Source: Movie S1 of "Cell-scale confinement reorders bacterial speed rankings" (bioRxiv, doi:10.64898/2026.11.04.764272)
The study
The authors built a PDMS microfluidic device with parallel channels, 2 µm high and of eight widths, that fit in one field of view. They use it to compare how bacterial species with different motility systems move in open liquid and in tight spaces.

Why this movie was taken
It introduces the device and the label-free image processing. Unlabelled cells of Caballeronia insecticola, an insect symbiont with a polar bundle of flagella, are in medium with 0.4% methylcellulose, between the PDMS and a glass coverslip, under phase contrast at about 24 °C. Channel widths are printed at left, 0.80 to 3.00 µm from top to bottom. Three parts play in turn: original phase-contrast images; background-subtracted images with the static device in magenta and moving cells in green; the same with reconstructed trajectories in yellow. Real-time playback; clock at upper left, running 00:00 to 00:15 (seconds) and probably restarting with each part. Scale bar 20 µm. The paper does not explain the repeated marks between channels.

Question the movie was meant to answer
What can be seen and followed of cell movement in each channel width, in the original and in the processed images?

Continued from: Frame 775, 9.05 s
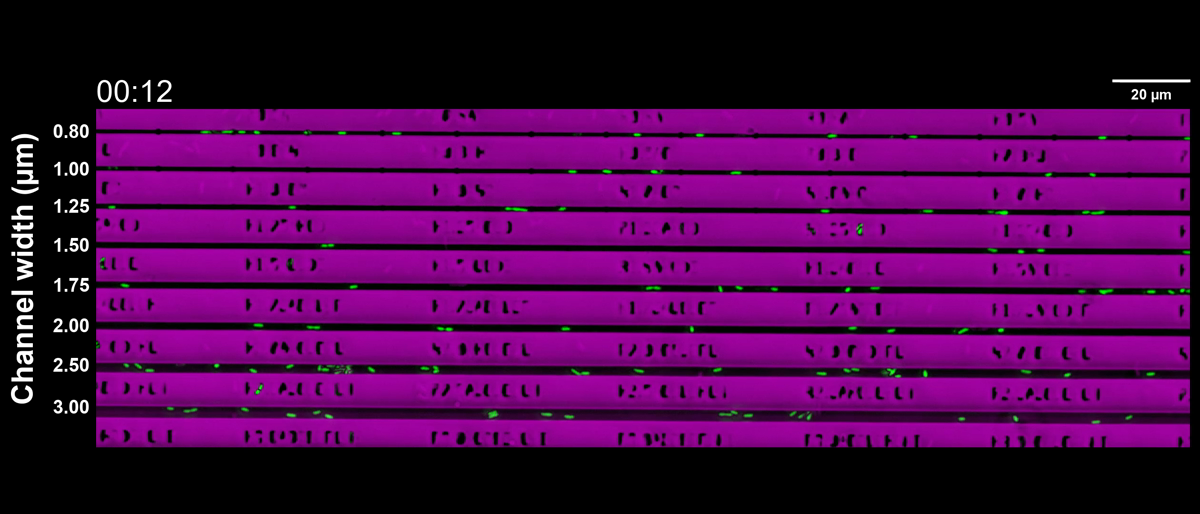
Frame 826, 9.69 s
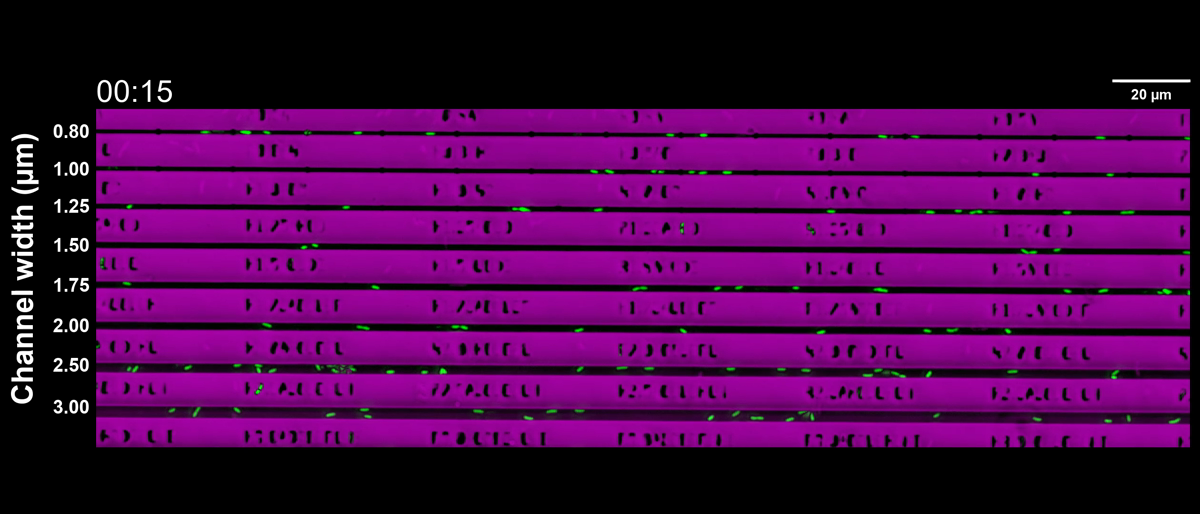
The bacteria now show a complete overtaking in a narrow channel. In the 1.50 µm channel the fast follower catches its slower leader, the bodies merge for nearly a second, and the follower comes out ahead along the opposite wall at about 4 µm/s. The rear cell continues at about 1.5 µm/s, the leader's earlier pace, so this is passing, and not a collision in which both slow down. In the 0.80 µm channel the crowded cells shift forward and cross one another near its front. The signal left behind at the rear stays exactly in place where phase contrast shows only fluid, so it is not a cell holding others back.

In the 2.00 µm channel an unusually long body hardly moves for a second, then runs at 7–9 µm/s, tilting as one; it may be a dividing cell. Behind it, a rod advances about 3 µm, swings steeply and slips back slightly, consistent with a brief reversal or wall contact. In the 1.75 µm channel another rod restarts after a stall, reaching nearly 5 µm/s. These separate restarts favour individual motor control over flow.

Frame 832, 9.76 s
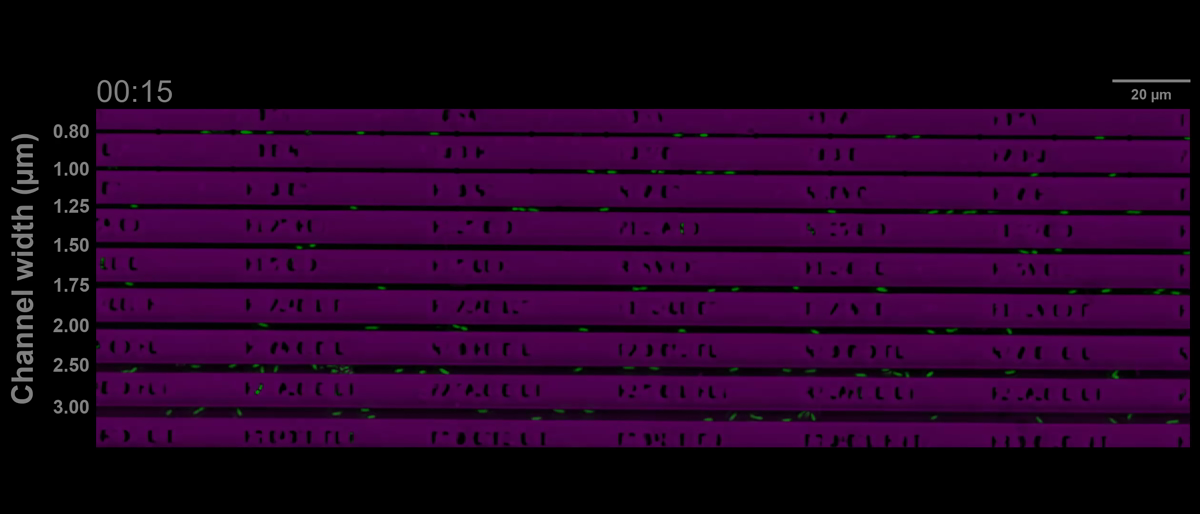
The bacteria keep moving in both directions within single channels, which again points to individual flagellar motors. The clock stays at 00:15, and only about a quarter of a second passes, so no reversal can be judged. In the 1.00 µm channel two close neighbours draw apart, by nearly 1 µm one way and about half that the other. Opposed swimming therefore persists at that width. In the 0.80 µm channel two cells each advance about 2 µm, or 8 µm/s, toward cells that hardly move. Whether they will slow, queue or slip past cannot be seen before the sequence ends.

In the 2.00 µm channel the long rod moves about 2.3 µm forward while others slip the opposite way. This is roughly 9 µm/s, so speeds averaged over a second or more miss such short bursts.

The fade dims the labels too, marking the end of this sequence and not a loss of activity.

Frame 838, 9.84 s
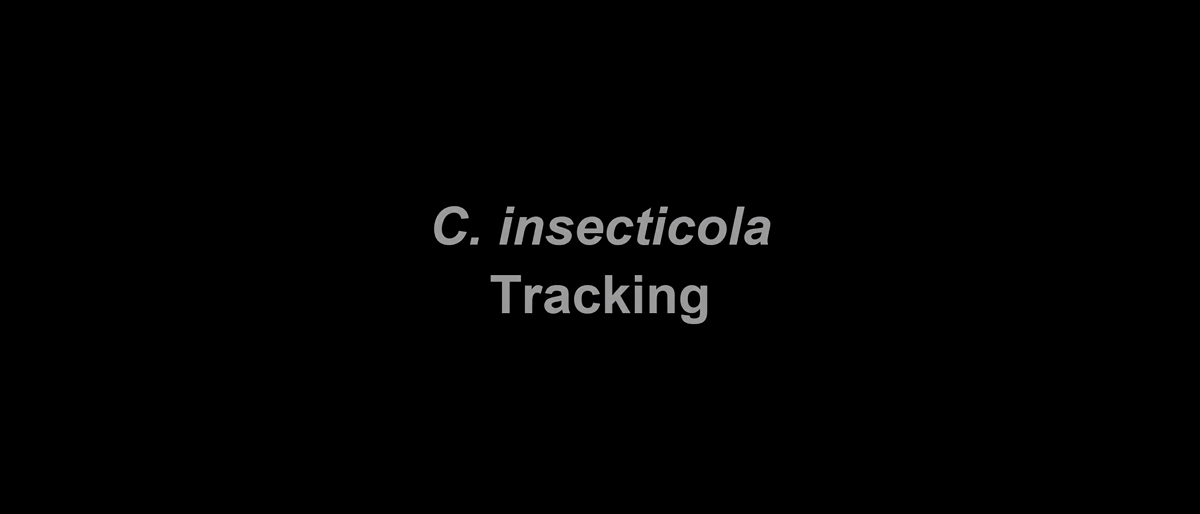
The bacteria drop out of view as the background-subtracted sequence fades to a title card announcing tracking, so nothing new about their swimming can be read, and their disappearance is not a loss of motility.

Trajectories should put numbers on behaviour already seen in single cells: the overtaking in the 1.50 µm channel, the reversal in the 1.75 µm channel, the burst near 9 µm/s in the 2.00 µm channel and the 15 µm/s run in the 1.25 µm channel. A cell driven by its own motors should leave a path with its own stops and turns, whereas cells carried by one current should share direction and timing. Body wobble would probably add a side-to-side weave in the wider channels that close walls suppress.

Tracks can still break or swap identities where cells touch or pass, as in the 0.80 µm group, and a reversal in a narrow channel may simply retrace its own line. If the same recording is replayed, this is again not independent evidence.

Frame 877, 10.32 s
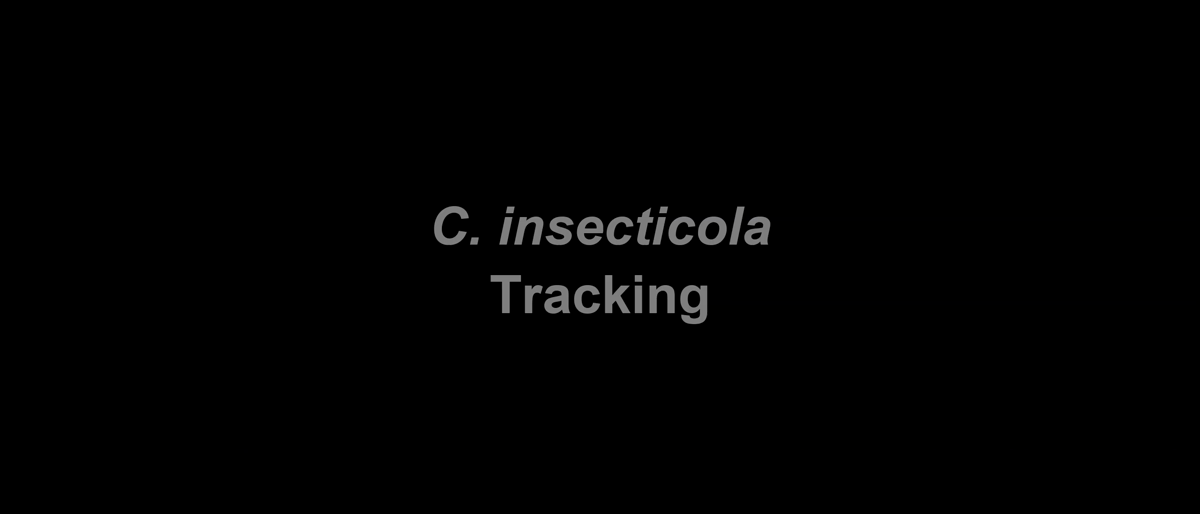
The bacteria stay out of view behind the tracking card, so this interval adds nothing about their swimming. The card brightens and then dims, so the trajectories are probably about to begin.

One caution applies to reading them. A track follows the cell body alone, because the flagella that drive it are not resolved here. A path that doubles back would therefore show that a cell's travel reversed, but not whether its motors switched between pushing and pulling, its bundle wrapped around the body, or a wall or neighbour pushed it back. In other work on this species, motor reversal in a narrow passage went with wrapping in one direction and a trailing, unwrapped bundle in the other [PMC12820085]. The lack of a track would not prove that a cell cannot move either, since a paused or jammed cell may have been subtracted with the device and a very fast or crowded one may be lost by the tracking.

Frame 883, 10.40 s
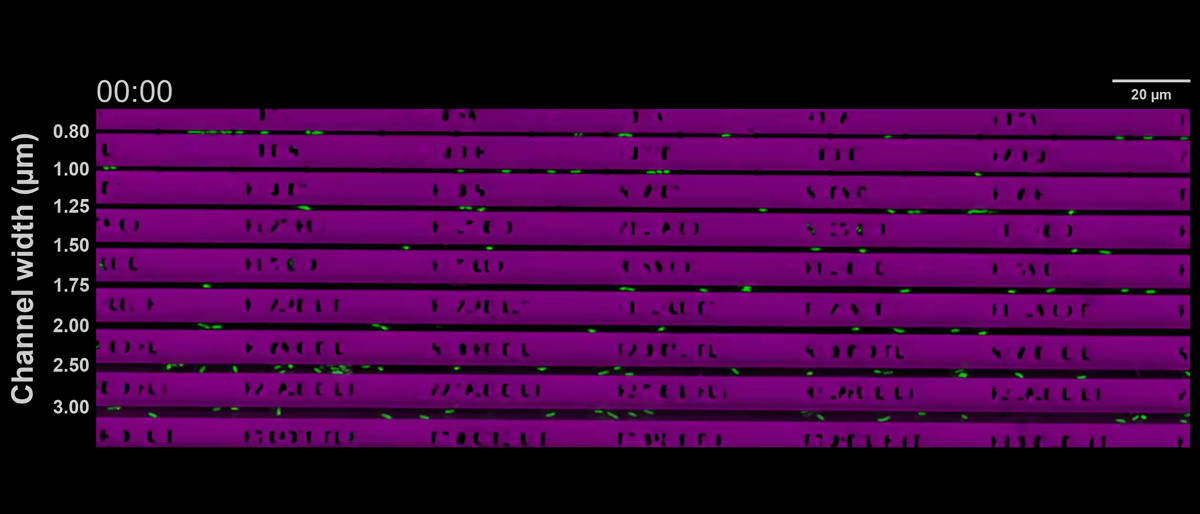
The bacteria are back at the start of the same recording. The clock reads 00:00, and the end-to-end row in the 0.80 µm channel, the near-static spots in the 1.00 µm channel and the dense cluster in the 2.50 µm channel match the arrangement that opened the background-subtracted part. The tracks will therefore retest the matching of individuals, not provide new swimmers. No path is long enough yet to give speed or direction.

Tight walls have not emptied the narrow channels. The 0.80 µm channel holds roughly a dozen bodies, against about six in the 1.50 µm channel. Cells lingering near stuck neighbours could raise the count, but so could chance loading or leftover signal from the subtraction. In the 3.00 µm channel the rods are spread across the width, about a third near each wall and the rest between. In other work swimming bacteria linger along surfaces, but this spread is too even to show it here.

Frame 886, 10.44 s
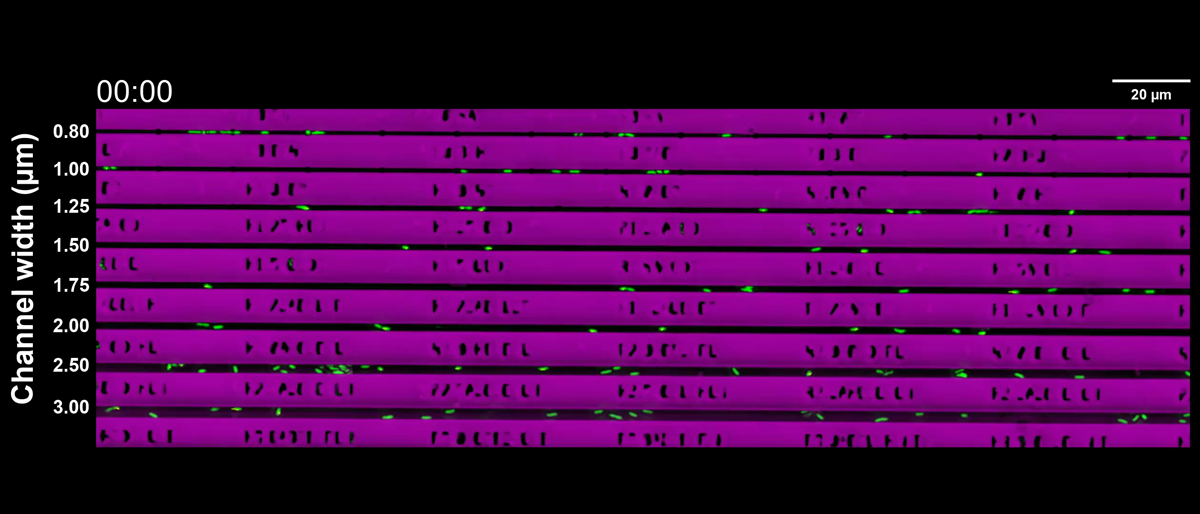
The bacteria repeat the small moves that opened the background-subtracted part. In the 1.75 µm channel, the cell nearest the left end edges forward by under 1 µm and tilts slightly, while its counterpart in the 2.00 µm channel swings from oblique to nearly lengthwise. The near-static spots in the 1.00 µm channel and most of the end-to-end row in the 0.80 µm channel hold their places. This match supports a replay of the same recording, so it adds no independent evidence for wobble.

The speed of the swing is informative. The 2.00 µm rod, nearly 4 µm long, turns about 12° in roughly an eighth of a second, probably too fast for thermal jostling of so long a rod in thickened medium. Active body rotation driven by the flagellar motors fits better, though a wall contact remains possible.

No trajectory is long enough to read, so the paths do not yet add to the reversals and passing seen earlier. The brightening is another fade-in.

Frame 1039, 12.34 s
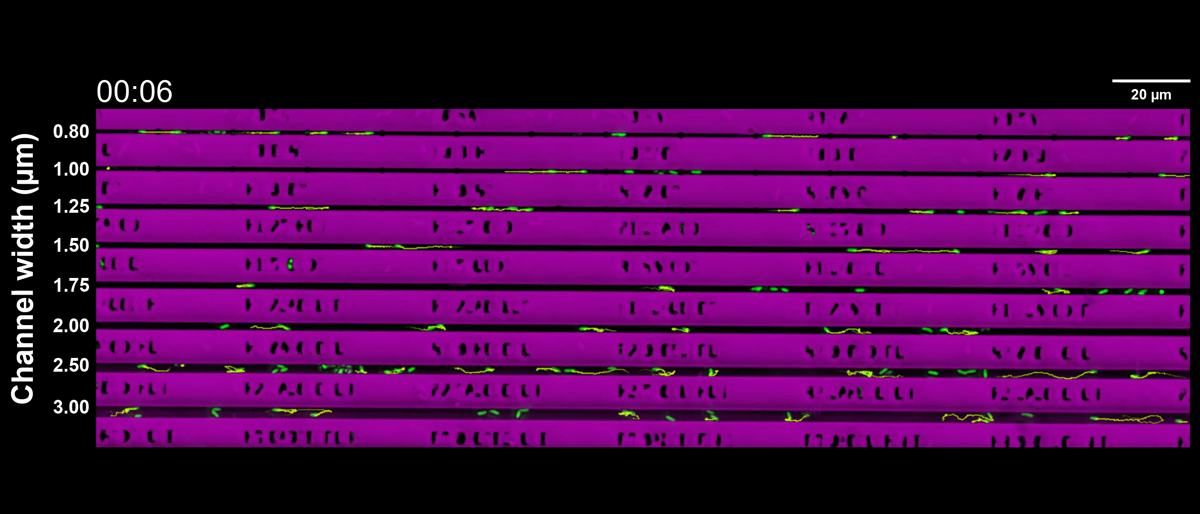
The bacteria now leave paths that show how walls shape their swimming. In the 0.80 and 1.00 µm channels paths are straight lines, one about 20 µm long, as walls allow travel only along the axis. In the 3.00 µm channel a cell runs at about 8 µm/s, curving from one wall to the other and back; another path forms an elongated loop, its outward and return lines apart, so there is room to turn or shift sideways when reversing.

Tracking supports the reversal in the 1.75 µm channel: the cell runs forward at about 5 µm/s, backs up at about 1 µm/s, then advances again, probably through motor switching. In the 2.00 µm channel a rod waits, then covers about 8 µm in a second, supporting short bursts. The fastest cell, running some 50 µm along the 1.25 µm channel at about 15 µm/s, leaves no path behind it, so the displayed tracks miss at least one rapid swimmer.

In the 1.50 µm channel the slow leader's path zigzags finely, so these walls probably do not abolish body wobble, though tracking noise could contribute. Much of the dense 2.50 µm cluster lacks tracks, fitting anchored cells or crowding that defeats tracking.

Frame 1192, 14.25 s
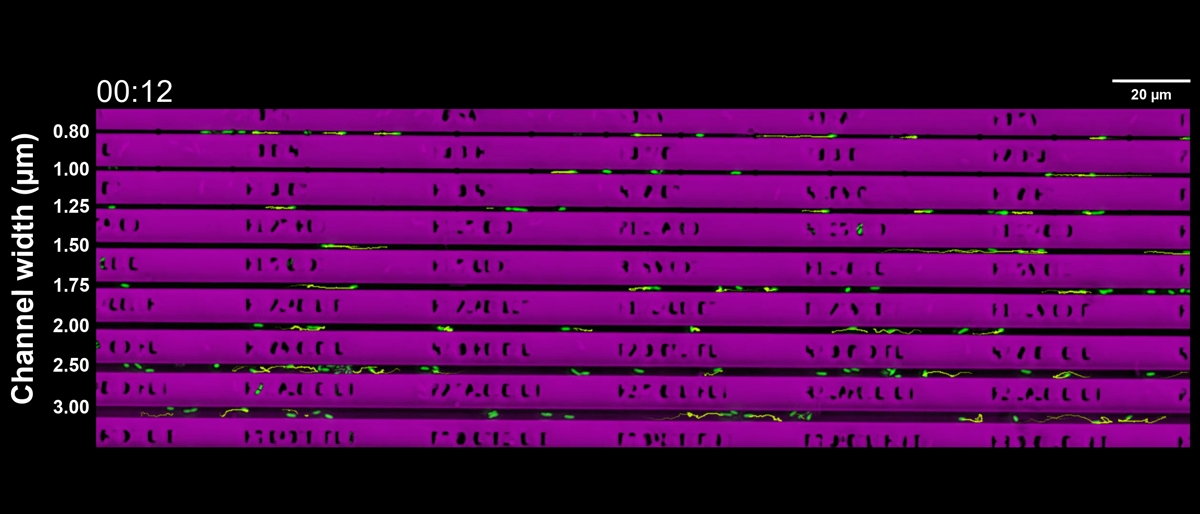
The bacteria keep choosing their own pace and direction within a shared channel. In the 1.50 µm channel one cell pauses for about two seconds, then runs on at roughly 5–6 µm/s. A second approaches from behind at about 8 µm/s before slowing, and a third ahead of them turns back after swimming toward them. Meanwhile, the steady cell near the left end travels the opposite way at about 2 µm/s, so one current cannot explain these paths.

In the 2.00 µm channel two overlapping cells part at about 3–4 µm/s, one leaving a coarse zigzag that strengthens the wobble reading. In the 3.00 µm channel a cell stays for about three seconds in a knot a few micrometres across, then leaves along the axis. It was probably reorienting through repeated reversals, or briefly held at a wall and then freed.

Paths now also cross the dense 2.50 µm group, so free swimmers move among any anchored cells. Older paths fade, so an untracked stretch may still have been travelled.

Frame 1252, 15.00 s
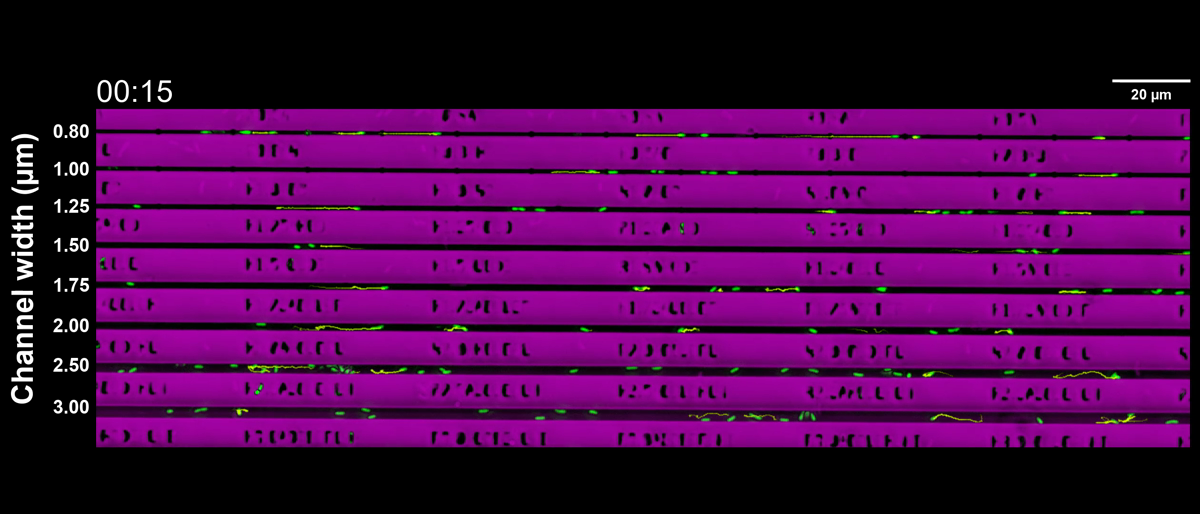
The bacteria switch separately between slow and fast travel. In the 1.25 µm channel one cell covers about 17 µm in nearly three seconds, slows midway to about a third of its pace without turning back, then speeds up. In the 1.75 µm channel another creeps, then accelerates to about 6 µm/s. Such changes probably reflect altered motor output or flagellar arrangement, though wall drag could contribute.

In the 2.00 µm channel the long body leaves a coarse zigzag while nearly stalled, then a smoother path at about 8–9 µm/s. To its left, a rod rocks without advancing, so body rotation need not bring travel; it may be held at one end.

The path display loses the overtaking in the 1.50 µm channel: it stops growing before the overlapping bodies part, although the bodies themselves separate with the faster cell in front and the slower one still at its own pace behind.

In the 0.80 µm channel a straight path lengthens by roughly 15 µm toward a slower cell but has not reached it when the movie ends, so this approach alone shows neither queuing nor passing. The anchored 2.50 µm cluster remains.

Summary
Caballeronia insecticola swims by rotating a polar flagellar bundle against its counter-rotating body. Channel walls restrict how far the rod can tilt and turn, but the 2 µm depth still lets cells pass one another. The three parts replay one 15-second recording, so agreement between them is not independent evidence.

In phase contrast (0–4.56 s), rods swam, stopped and turned back at every width, though in the 0.80 and 1.00 µm channels they were faint. Background subtraction (5.20–9.76 s) made the same cells stand out. Cells turned back repeatedly in all eight channels, and opposed movement within a channel favoured flagellar swimming over one shared current. Typical speeds were about 1–3 µm/s, with runs of 5–9 µm/s and a fastest cell at about 15 µm/s in the 1.25 µm channel (7.14 s).

Tracking (10.40–15.00 s) showed straight paths in the narrowest channels, fine or coarse zigzags at 1.50 and 2.00 µm, and curves and a loop at 3.00 µm. Nine in ten rods lay within about 10° of the axis at 0.80 µm, but within only about 50° at 3.00 µm. The 2.50 µm cluster persisted around a fixed body.

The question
The movie answers this well for movement, less well for mechanism. The original images (0–4.56 s) already contain moving cells at every width, but contrast is poor in the tightest channels. The processed images (7.14 s) make bodies, reversals and passing readable, including at 0.80 µm. Tracks (12.34–15.00 s) add path shape: axial lines in tight channels, lateral movement in wide ones.

The processing has its own errors. Stationary cells are subtracted, a cell that leaves its resting place can leave a false signal over empty fluid, and the fastest run has no displayed path. Net movement leaned slightly toward one end in most channels, so a slow background drift is possible. Flagella are not resolved, and one short recording cannot establish how speed depends on width.

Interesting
1. Cells passed one another at 1.50 µm (9.69 s), and also at 1.25, 1.00 and 0.80 µm (7.14 s). The passing is fairly certain. Pale and dark rods suggest that in the narrowest channels they pass one above the other in the 2 µm depth, which is probable. Repeat in channels 1 µm deep, where passing should stop and queues should form.

2. In the 1.75 µm channel one cell went forward at about 5 µm/s, backed up at about 1 µm/s, then advanced again (7.14 and 12.34 s), whereas a 0.80 µm cell travelled at 5–6 µm/s both ways. In other work this species wraps its flagella in one direction and trails them in the other [PMC12820085]. The reversals are sure, the link to wrapping here a guess. Label the flagella and image them at high speed in the same channels.

3. The fastest cell ran in a narrow channel, 1.25 µm wide, among neighbours several times slower (7.14 s). The speed is well supported, but it is one cell. Its bundle state, its height between the walls or cell-to-cell motor differences could explain it. Track many such runs with a method that keeps fast cells, and label the flagella.

